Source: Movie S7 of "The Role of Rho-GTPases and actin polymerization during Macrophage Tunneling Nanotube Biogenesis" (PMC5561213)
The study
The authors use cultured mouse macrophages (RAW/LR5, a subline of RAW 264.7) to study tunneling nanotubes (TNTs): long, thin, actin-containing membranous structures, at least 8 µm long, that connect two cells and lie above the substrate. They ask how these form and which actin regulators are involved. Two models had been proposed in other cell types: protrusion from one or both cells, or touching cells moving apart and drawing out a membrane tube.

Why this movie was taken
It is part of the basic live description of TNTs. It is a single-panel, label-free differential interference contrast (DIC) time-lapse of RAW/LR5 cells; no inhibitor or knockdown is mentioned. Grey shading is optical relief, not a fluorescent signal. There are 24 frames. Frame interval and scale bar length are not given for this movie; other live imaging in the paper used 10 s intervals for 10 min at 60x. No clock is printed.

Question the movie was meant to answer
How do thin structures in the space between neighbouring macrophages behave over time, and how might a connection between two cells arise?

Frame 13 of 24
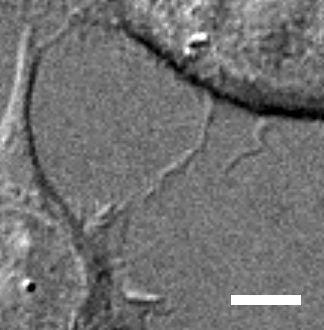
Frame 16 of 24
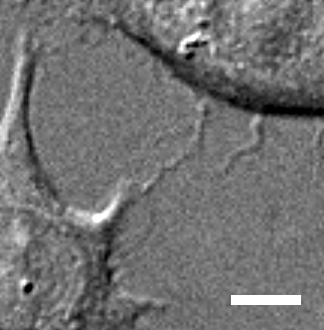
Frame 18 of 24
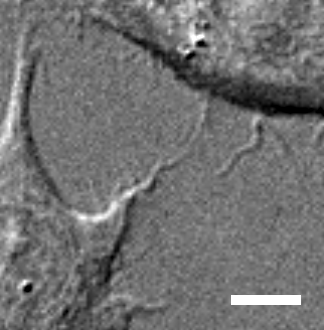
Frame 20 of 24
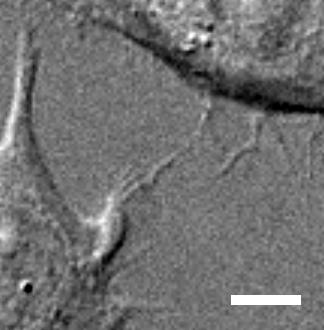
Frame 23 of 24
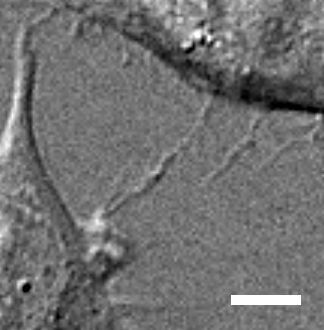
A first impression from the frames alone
A ruffle and lamella advance along an existing intercellular strand, then withdraw and leave the connection in place. Seen: after the strand becomes a single line (frames 11-12), a short projection appears beside its root (13), becomes a steep ridge (14-15) and a cone (16), then a triangular lamella whose tip thickens the strand toward mid-gap (18). It folds (19-21), breaks into lumps (22-23) and is mostly gone at 24, while the strand still reaches the thick cell. Known: in other macrophages, lamellipodia can follow filopodia that have caught bacteria. Inference: a cell-cell strand may act as a guide or anchor for lamellar growth, or the ruffle may be a test advance along a contact. This would be a dynamic relation between a ruffle and a candidate nanotube, which the background describes only as a thin structure. One event cannot separate guidance from coincidence.

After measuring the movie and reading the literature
Ruffle runs along a macrophage-to-macrophage thread, then retreats
In one recorded event, a sheet-like ruffle grew from a macrophage at the base of a thin thread to its neighbour, reached about halfway along it and mostly shrank back while a thread stayed visible; whether the thread guided the ruffle was not tested.

What is missing comes first: nothing here tests whether the thread guides the ruffle. That would need many link roots compared with free margins, or cutting the thread. The only comparison available, a second ruffle on the same cell, counts against a link-specific trigger.

Two macrophages face each other across a gap bridged by a thin, wavy strand. In one event in one movie, a ruffle spreads from the strand's base on the flatter cell. Bright signal at the root rises from 45-150 pixels to 1166 at frame 19, then falls to 387 at frame 24, still above its starting level. With the thin strand filtered out, the sheet reaches 31 pixels along the strand at frame 13, 82 at frame 18 (about halfway) and 4 at frame 24. The strand stays visible beyond it, by eye and by contrast, though at frame 17 only just above the background limit. By frame 24 its inner half is two near-parallel lines. Earlier, at frames 6-7, the link looks interrupted.

Alignment is partial. The tip is within 4 pixels of the strand line in the first three frames, but 7-10 pixels away in six of eleven. The same cell also ruffles about 90 pixels away, peaking at frames 13-14, before the root ruffle. The strand's other root shows no ruffle. A cell-wide bout or a travelling wave therefore remains a serious rival.

Among the other movies, S8 and S9 are one recording, rotated and rescaled, so five opened movies give four independent ones. In that recording, membrane label shows one connected strand broadening at its origin and a swelling moving out, with a thread still reaching the partner. The swelling's widest point then shifts partly back, but the strand stays wide to the end. So the advance recurs in one of four and the withdrawal in none. S5 shows a steady nanotube; inhibitor movies, sampled every fourth frame, show ruffles without a clear run along a link.

The authors use S7 to show threads that protrude, intertwine and fuse. The passages I read do not mention the ruffle; Fig 4a shows S9's widened strand without comment. Their sensors place Cdc42 activity at nanotube bases and Rac1 activity along them; linking that to this ruffle is inference.

The nearest known result is fibroblast lamellipodia advancing along a filopodium once it adheres; macrophages also push lamellipodia towards bacteria held by filopodia. What is left as new is only the setting: a strand between two macrophages. The event is real; guidance is plausible but undecided.

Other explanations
1. Coincidental ruffle during a cell-wide bout, or a wave travelling along the margin. For: second ruffle on the same cell peaks at f13-14, the root one at f19; ruffles without clear links in S10 and S11; a corner of a spread cell is a favoured ruffle site (established knowledge). Against: early alignment in 3 of 3 frames; a related event in S8/S9. 0.35; not excluded and compatible with the main explanation.
2. Tension from the strand pulling the margin into a cone. For: triangle at f18. Against: curved bright ridge, spikes, folding and lumps; wavy strand. 0.05.
3. Flow or vesicular bulge within an open tube. For: mobile swelling in S9. Against in S7: broad sheet attached to the margin. Continuity untestable. 0.04.
4. Focus or drift artefact. Against: local change, flat background. 0.01.

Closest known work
Nearest: PMC4167701 (opened, passages). In spreading fibroblasts, immediately after a filopodium's first surface contact, the lamellipodium at its base advances along the shaft, with protrusion/retraction cycles. Same: base-to-shaft advance and retraction. Differs: substrate adhesion, not a cell-cell strand; fibroblasts.
PMC3791455 (opened, passages): J774 macrophages hold a bacterium by a filopodium, then protrude a lamellipodium towards it. Same: macrophage, contact then local lamellipodium. Differs: bacterial target, ends in uptake.
PMC8042924, PMC11507850 (openings only): ruffle background. PMC13237313 (opening only): TNT formation by protrusion or dislodgement.
Left as new: only that the anchored process is a macrophage-macrophage strand, in one event.

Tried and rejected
Tip position by threshold on the contrast kymograph: useless, since the outer strand also passes the threshold; replaced by the opened mask. S8 and S9 as two repeats: rejected, same recording. My earlier wording "recurs on two strands" in S9: narrowed to one connected strand plus one process of uncertain connection. Absolute speed: rejected, conflicting bars. Drift or focus artefact: rejected. S9 widths: the fixed threshold misses the thin thread (reads 0 in the far third throughout), root values include the cell edge, and the search for the widest point starts at 25 px, the value returned in most frames; these numbers support only a swelling and its rough position in f47-55.

